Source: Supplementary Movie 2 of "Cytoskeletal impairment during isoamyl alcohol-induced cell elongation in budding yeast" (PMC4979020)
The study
The authors grow haploid Saccharomyces cerevisiae with or without isoamyl alcohol (IAA), a fusel alcohol already known to induce filamentous growth, and examine microtubules, actin and proteins that link them, partly by time-lapse imaging of single living cells.

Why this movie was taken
It is one of a pair, with and without IAA, following microtubules in strain BY23323. Tub1-GFP (α-tubulin) labels spindle and cytoplasmic microtubules; it is shown as a single grey fluorescence channel, in one panel. Cells were grown for 16 h in liquid YPD with or without 0.25% IAA, then filmed on YPD agar with or without 1% IAA. Which member of the pair this is remains unsure: the supplementary legend says Movie 2 is without IAA, but the main text's use of another movie number suggests even-numbered movies are IAA-treated. One image every 2 min; the printed clock runs from -58 to 300 min, and what time zero marks is not stated. No scale is given for the movie.

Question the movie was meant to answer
How do the spindle and cytoplasmic microtubules behave over time in this cell, in position, orientation and length?

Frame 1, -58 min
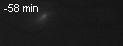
Budding yeast builds all its microtubules from spindle pole bodies embedded in a nuclear envelope that stays intact through mitosis. Microtubules on the nuclear side form the spindle. Those on the cytoplasmic side reach the cortex, where, as known from other work, the Kar9 and myosin V pathway first brings the spindle close to the neck and dynein later pulls it through (PMC3983083). Tub1-GFP reports both sets, with bundled spindle microtubules normally far brighter than the one or few microtubules in a cytoplasmic array. The pair of movies asks whether isoamyl alcohol, which pushes cells toward filamentous growth, changes how these arrays form, point and lengthen. In the companion movie a rounded cell buds, sends a long spindle through the neck and separates from its daughter, as an untreated cell should. This member is therefore more likely the treated one, although the legend says the reverse.

At this moment the cell's polymerized tubulin is gathered into one short, compact bar, with weak haze around it that is probably unpolymerized Tub1-GFP plus out-of-focus light. No elongated anaphase spindle is present. The bar is most likely a short pre-anaphase spindle, but a bundle of microtubules from a single pole body in G1 could look the same at this resolution. Cytoplasmic microtubules cannot be resolved. The cell body shows only as a faint shading around the bar and no bud can be picked out yet, so the bar's alignment with the division axis cannot be judged.

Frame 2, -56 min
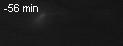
The cell still holds its polymerized tubulin in one short assembly lying along much the same axis, so nothing in these two minutes shows a change in spindle stage. The Tub1-GFP bar is dimmer and slightly displaced. A broad smear trails from one end, and a thin, very faint streak leaves the opposite end. A pre-anaphase spindle is known to be nudged about as cytoplasmic microtubules push and pull on its poles. The thin streak could be such a microtubule, while the broad smear looks more like a spindle end or nuclear region out of focus. A small focus shift would also dim and spread the signal, so neither depolymerization nor elongation can be inferred. Fast anaphase, which in other work lengthens the spindle by several micrometres within minutes, would probably have left a clearly longer bar, and none is visible.

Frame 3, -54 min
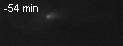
The microtubule array has moved and turned within two minutes, which suggests that cytoplasmic microtubules are repositioning the spindle pole body and the nucleus attached to it. Tub1-GFP now peaks in a compact focus on a shallower axis. A tail extends on the side where the thin streak lay at -56 min, while the broad smear on the other side has gone. In other work, yeast cytoplasmic microtubules grow and shrink by about a micrometre or more per minute, so the streak could have thickened into this tail as microtubules grew toward the cortex there. Alternatively, a short spindle may have swung and tilted, leaving one end sharp and the other out of focus.

Drift of the cell could explain the displacement, but not the change from a bar to a focus with a tail. That form makes a single pole body with its microtubules more plausible than my first note allowed, though a short pre-anaphase spindle still fits. No elongated anaphase spindle is visible.

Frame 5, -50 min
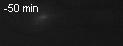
The cell keeps its microtubules in one compact array that is still changing position and tilt. Tub1-GFP spread into a dim patch with no clear focus at -52 min, then came back as a short bar, fainter than at -54 min and displaced away from the former tail. Broad haze lies on the flank away from that tail, as it did at -56 min.

The quick return makes the blurred stage more likely a spindle, or a pole body with its microtubules, swinging toward the optical axis or leaving focus than one being dismantled and rebuilt. Cytoplasmic microtubules pulling or pushing at the cortex could drive this, but drift of the whole cell or of focus could explain much of it. The haze is too broad and keeps too much to one flank to be a single cytoplasmic microtubule, so it is probably nuclear or cytoplasmic tubulin out of focus. The case for one pole body over a short spindle weakens. Sustained elongation is not visible.

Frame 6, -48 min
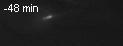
The cell still has an intact, compact microtubule bundle, which has come back sharp and bright within two minutes. That recovery supports reading the dim stages as the bundle tilting or leaving focus, since rebuilding it is not needed to explain them. Tub1-GFP now forms a well-defined short rod, tilted relative to -50 min and shifted toward its brighter end. The uneven brightness fits a short pre-anaphase spindle with one half better focused, or a single pole body at the bright end with its microtubules trailing behind.

A very faint streak continues beyond the bright end, roughly in line with the rod and on the same side as the streak at -56 min and the tail at -54 min. That recurrence makes it the best candidate for a cytoplasmic microtubule reaching toward the cortex. It could be guiding or pulling that pole, and the shift is in its direction, but drift of the cell would look the same. The rod looks little changed in length, so anaphase elongation is not shown.

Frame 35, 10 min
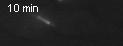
The cell now holds a bipolar spindle inside the mother body, close to the neck of an elongated bud, and it has stopped short of anaphase. The mother, the narrow neck and the elongated bud become recognizable as faint outlines and haze over this interval. The compact bundle first blurs into a broad patch several times between -46 and -32 min, returns as a short rod at -30 min and passes through near end-on views at -14 to -8 min. From -6 min it is a straight rod roughly one and a half times its length at -48 min, with a brighter spot at each end where the pole bodies should sit. A single pole body with trailing microtubules no longer fits. Length barely changes from 0 to 10 min, which suggests a metaphase-like balance between outward motor sliding and chromosome tension.

One pole lies near the neck while the spindle swings about it. The spindle lies along the mother-bud axis at 0 to 2 min, turns about 30° off it by 4 min, reaches about 45° by 8 min, then partly turns back. The cell outline hardly moves over these minutes, so the spindle itself is turning. A streak leaves the bud-facing pole at 8 min and shortens to a stub by 10 min, probably a cytoplasmic microtubule acting at the cortex. Such pulling toward the neck without entry into the bud is typical of Kar9-dependent positioning before anaphase (PMC3983083).

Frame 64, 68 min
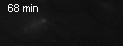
The cell keeps one continuous bipolar spindle in the mother for this whole hour and does not divide. Tub1-GFP shows a straight rod with spots at its poles in most images from 12 to 42 min, slanting toward the neck. It shrinks to a single bright focus at 44 min, when the spindle must be seen nearly end-on, because it is a rod again two minutes later. From 46 to 52 min it is a fainter, partly blurred bar that reaches beyond its earlier length, and from 58 to 62 min it is a sharp rod again, sloping the opposite way. Spindle alignment before anaphase normally takes 20–30 minutes (PMC7895971), so a bipolar spindle held unsegregated for over an hour points to a real delay before anaphase.

The axis steepens until 64 min, when one pole stays sharp and the other fades. A single spot remains at 66 min, and at 68 min a dim focus with a diffuse trail lies on the former axis. The cell outline is steady to about a pixel in the second half of this interval, so these swings belong to the spindle. Cytoplasmic microtubules pulling on its poles probably cause them, and the bud-facing pole stays beside the neck without passing through. The trail at 68 min is too blurred to tell early anaphase from tilt.

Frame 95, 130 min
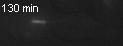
The spindle lengthens to an intermediate size in this interval, without passing through the neck. At 90 to 94 min Tub1-GFP forms a straight rod with a distinct spot at each pole, about one and a half times its end-to-end length at 0 to 10 min, and at 114 to 118 min it is nearly as long. It repeatedly collapses in projection, to two close spots at 96 min and then to single bright foci at 98 and 108 min. Its total Tub1-GFP signal stays similar in most of these compact views while the focus brightens, so the spindle is turning end-on, not losing its microtubules. It also flips its slope by about 70° between 82 and 84 min. By 122 to 128 min it is compact again, and at 130 min it is a straight rod, still shorter than at 94 min.

In other work the pre-anaphase spindle grows only slowly (PMC7895971), so a gradual stretch of a delayed metaphase spindle fits better than anaphase. A slow or stalled early anaphase remains possible, because chromosomes are not labelled. From about 110 min a faint streak continues from the bud-facing side through the neck into the bud. It is probably a cytoplasmic microtubule, which could hold and reorient that pole from the bud cortex. No Tub1-GFP spindle pole enters the bud.

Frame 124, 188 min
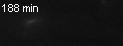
The spindle straightens, stretches, then bends and loses about half its microtubule signal without entering the bud. From 132 to 154 min Tub1-GFP forms a rod nearly in line with the mother-bud axis, lengthening again to about one and a half times the 0 to 10 min length. At 156 min it is a curved arc with one bright pole, at 158 min a hook, and by 160 min a compact bundle. Such buckling is rare in normal metaphase spindles, which stay rigid, but occurs when microtubule crosslinking fails (PMC5584168). A long spindle pressing against the cell boundary, or breaking down as it leaves mitosis, would also explain it.

Total bundle signal is similar through the bend but falls to about half between 164 and 168 min, while the mother's diffuse tubulin changes little. That favours disassembly of spindle microtubules, or loss of one half-spindle from the focal plane, over bleaching. A single focus then persists from 168 to 182 min. The earlier end-on spindles kept nearly their full signal, so tilt alone does not explain it. At 184 to 186 min a dim bar with tapered ends opens out, then shortens at 188 min. It could be cytoplasmic microtubules from one pole body or a much reduced spindle. The streak through the neck weakens after about 166 min and is no longer clear from 184 min. No division into the bud is seen.

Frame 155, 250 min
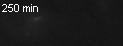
The cell keeps only a small microtubule array in the mother for this hour and does not rebuild a long spindle. Tub1-GFP is a focus at most times from 194 to 202 min, then a short, slanting bar that stays nearly in place, with modest opening and closing. From 240 to 250 min it goes from a focus to a longer bar at 244 to 246 min and back to a dim stub. Paired pole spots are not resolved. A reduced spindle tilting in and out of the plane, or one pole body growing and losing cytoplasmic microtubules, would both fit.

Total bundle signal stays near half of its value at 132 to 154 min even though the background level has recovered and the mother's diffuse tubulin is similar. The cell has therefore probably kept fewer polymerized microtubules, rather than merely bleached, although a partly out-of-focus array would also look weaker. The streak through the neck seen until about 166 min is not detectable, which fits fewer cytoplasmic microtubules reaching the bud.

A faint second spot lies deeper in the mother, off the array's axis. It was already present near there when the bipolar spindle showed both of its poles elsewhere, so it is not a pole separated by a later division, and it lies inside this mother's outline, so it is not a neighbour. It may be a tubulin clump or autofluorescent body.

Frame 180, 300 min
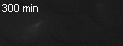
The cell holds its small microtubule array on a steadier axis to the end, still in the mother and without an elongated spindle. From 252 to 276 min Tub1-GFP stays a faint, short bar beside its former place. From about 278 min it shifts inward and turns to a steeper tilt, and from 290 to 300 min it keeps nearly the same direction. Cytoplasmic microtubules anchored at the cortex could hold it this way, although a nucleus confined by the cell's shape could look the same.

A broad, faint trail runs from the bar's inner end deeper into the mother, roughly toward the faint second spot. The trail could be cytoplasmic microtubules or diffuse tubulin. That spot has kept nearly the same place since well before the array turned toward it, so their lining up at the end does not show two separating poles.

The elongated bud still shows no microtubule array of its own, and its diffuse tubulin has dimmed relative to the mother's, with a darker disc that may be a vacuole. No spindle has crossed the neck in the full sequence, so this cell completes no visible nuclear division into that bud. One cell with no paired control in view cannot show that isoamyl alcohol is the cause.

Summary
Budding yeast grows nuclear microtubules, which form the spindle, and cytoplasmic microtubules, which position it, from spindle pole bodies in an intact nuclear envelope. Here the spindle stays in the mother body beside the neck of an elongated bud for nearly six hours. From -58 to -8 min Tub1-GFP marks a compact array that tilts, blurs and returns. From -6 min it is a straight bipolar spindle, which turns repeatedly, often seen end-on, while one pole stays near the neck. It lengthens to about one and a half times its 0–10 min length by 90–94 min and again at 146–154 min, without crossing the neck. At 156–158 min it bends into an arc and a hook, then compacts. Between 164 and 168 min its signal falls to about half while the mother's diffuse tubulin changes little, which probably reports loss of spindle microtubules. A single focus, then a small faint bar, remains to 300 min, without resolved paired poles. No full anaphase or division into the bud is visible.

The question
The movie answers most of this in relative terms. Position: the spindle stays in the mother, with its bud-facing pole close to the neck at many times from -6 to 142 min, and later lies deeper. Orientation: it swings by tens of degrees within two minutes and through the optical axis, while the cell outline is steady to about a pixel from about 52 min, so these are spindle movements. It is best aligned with the mother-bud axis at 0–2 and 130–152 min. Length: roughly constant at 0–10 min, 1.5-fold longer at 90–94 and 152 min, then short; tilt explains the brief shortenings before 156 min but not the later loss of signal. Cytoplasmic microtubules appear as faint streaks, including one through the neck most clearly at 110–166 min and not clear after 184 min, but their lengths cannot be measured. There is no scale.

In the companion movie a rounded cell's spindle lengthens about 2.4-fold through the neck within about 16 min and the cell divides. The elongated bud and absent division here suggest this is the isoamyl-alcohol member, contrary to the legend, but one cell per condition cannot prove a drug effect.

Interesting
First, a bipolar spindle persists from -6 min for more than two and a half hours without crossing the neck, although alignment before anaphase normally takes 20–30 min (PMC7895971). The spindle assembly or morphogenesis checkpoint could be holding it in metaphase, or anaphase may have stalled. Confidence in a delay is high, in its cause low. Filming Pds1 (securin) and a chromosome marker, then deleting MAD2 or SWE1, would test this; BUB2 deletion would test a block to mitotic exit.

Second, the stretched spindle buckles at 156 min and loses about half its signal by 168 min. Metaphase spindles are normally rigid, and bent or collapsed ones appear when the crosslinker She1 is missing (PMC5584168). This could be mechanical failure, or mitotic exit with the nucleus left in the mother. I am confident of the bend and fairly confident of the loss. Z-stacks with Spc42-mCherry and Ase1 or She1 tagged would tell whether both poles remain and whether the midzone fails first.

Third, the bud-facing pole is often held near the neck yet never enters, although a streak reaches into the bud. Kar9 guidance may work while dynein pulling is weak or not yet started. Confidence is low. Imaging dynein, Num1 and Kar9 with a bud-neck marker, with and without isoamyl alcohol and in dyn1Δ and kar9Δ cells, would separate these.

